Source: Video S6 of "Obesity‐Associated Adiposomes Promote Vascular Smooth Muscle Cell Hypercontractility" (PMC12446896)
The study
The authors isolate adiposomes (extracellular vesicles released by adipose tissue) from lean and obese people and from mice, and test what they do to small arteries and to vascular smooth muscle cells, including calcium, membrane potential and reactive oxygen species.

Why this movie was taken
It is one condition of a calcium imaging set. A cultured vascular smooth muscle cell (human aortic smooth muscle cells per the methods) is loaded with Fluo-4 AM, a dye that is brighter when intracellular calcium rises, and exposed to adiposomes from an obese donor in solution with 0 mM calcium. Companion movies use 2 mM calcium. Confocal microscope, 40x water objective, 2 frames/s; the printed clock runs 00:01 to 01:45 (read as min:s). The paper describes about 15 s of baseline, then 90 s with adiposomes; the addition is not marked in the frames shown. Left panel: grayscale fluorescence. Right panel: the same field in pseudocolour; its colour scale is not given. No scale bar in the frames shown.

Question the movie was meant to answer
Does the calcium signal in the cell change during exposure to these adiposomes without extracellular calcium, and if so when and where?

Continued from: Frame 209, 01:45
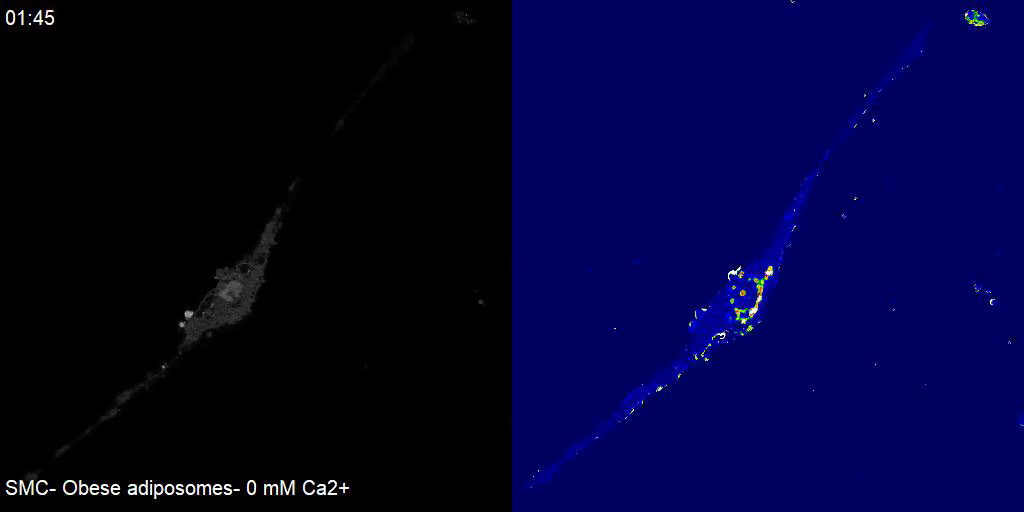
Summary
A vascular smooth muscle cell keeps cytosolic calcium low by pumping it out and into the sarcoplasmic reticulum, and raises it through membrane channels or store release. With no calcium added outside, a rise would have to come mainly from stores. Over 00:01–01:45 this cell showed no wave or cell-wide rise, and the spindle did not visibly shorten. Instead, Fluo-4 in most of the body fell smoothly by about a quarter, fastest in the first 20 s and without a step at 00:15; the processes dimmed too. Local sites beside the central region appeared from 00:02, roughly doubled in Fluo-4 by 00:15 and plateaued. They began as dark gaps at about half the brightness of nearby cytoplasm and rose to match it, which suggests cytoplasm replacing vacuoles more than free calcium. After 00:15 the dark hole of the central ring filled, a marginal vacuole filled at about 00:35–00:40, and a lobe pushed out beside it. A fragment beyond the upper tip brightened late while the cell dimmed.

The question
The movie answers it partly. No large or spreading calcium rise followed the described addition. Local signals did change, mainly beside the central region before adiposomes were due, and then at the opposite margin from about 00:32 to 00:58. Their confinement, their persistence and their match to filled gaps favour movement over calcium release, but do not prove it. In the companion movie with obese-donor adiposomes and 2 mM calcium, Fluo-4 in another cell first fell by about 15%, then doubled from that low between about 00:27 and 00:33. The contrast fits a response that needs outside calcium, but it is one cell each, and an emptied store here would look the same. The fall is not unique to this cell: a cell with lean-donor adiposomes in 2 mM calcium lost about 13% with no rise in its body. Bleaching or dye loss therefore probably contributes, though falling calcium is possible. The addition is unmarked, the colour scale is unknown and no frame tests store filling, so a small or slow release cannot be excluded.

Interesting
1. The cell lost many vacuole-like gaps within seconds, especially in the lower body (00:01 versus 00:07), before adiposomes were due. Vacuoles elsewhere stayed sharp, so a uniform focus change is unlikely. I am confident that the gaps filled, but unsure whether vacuoles collapsed, moved or tilted out of focus. Z-stacks with lysosome and lipid-droplet markers, plus a calcium-insensitive dye, would separate these causes.

2. The margin opposite the specked flank became lobed from about 00:30 and still crept outward at 01:45. This could be membrane blebbing, from stress, calcium-free solution or adiposomes. Rounded, brightening spots also appear around the cell in the lean-donor, 2 mM calcium movie, so calcium-free solution or obese vesicles may not be required. I am fairly sure of the shape change and have no basis for assigning a cause. A membrane dye, a vehicle control and a viability dye would test it.

3. The bright central ring dimmed by about as much as the cytoplasm, while its dark hole roughly doubled in Fluo-4. The dimming therefore needs no separate nuclear calcium change; the filled hole could be dye redistribution or a structure moving. A nuclear stain and a nucleus-targeted ratiometric calcium sensor would help.

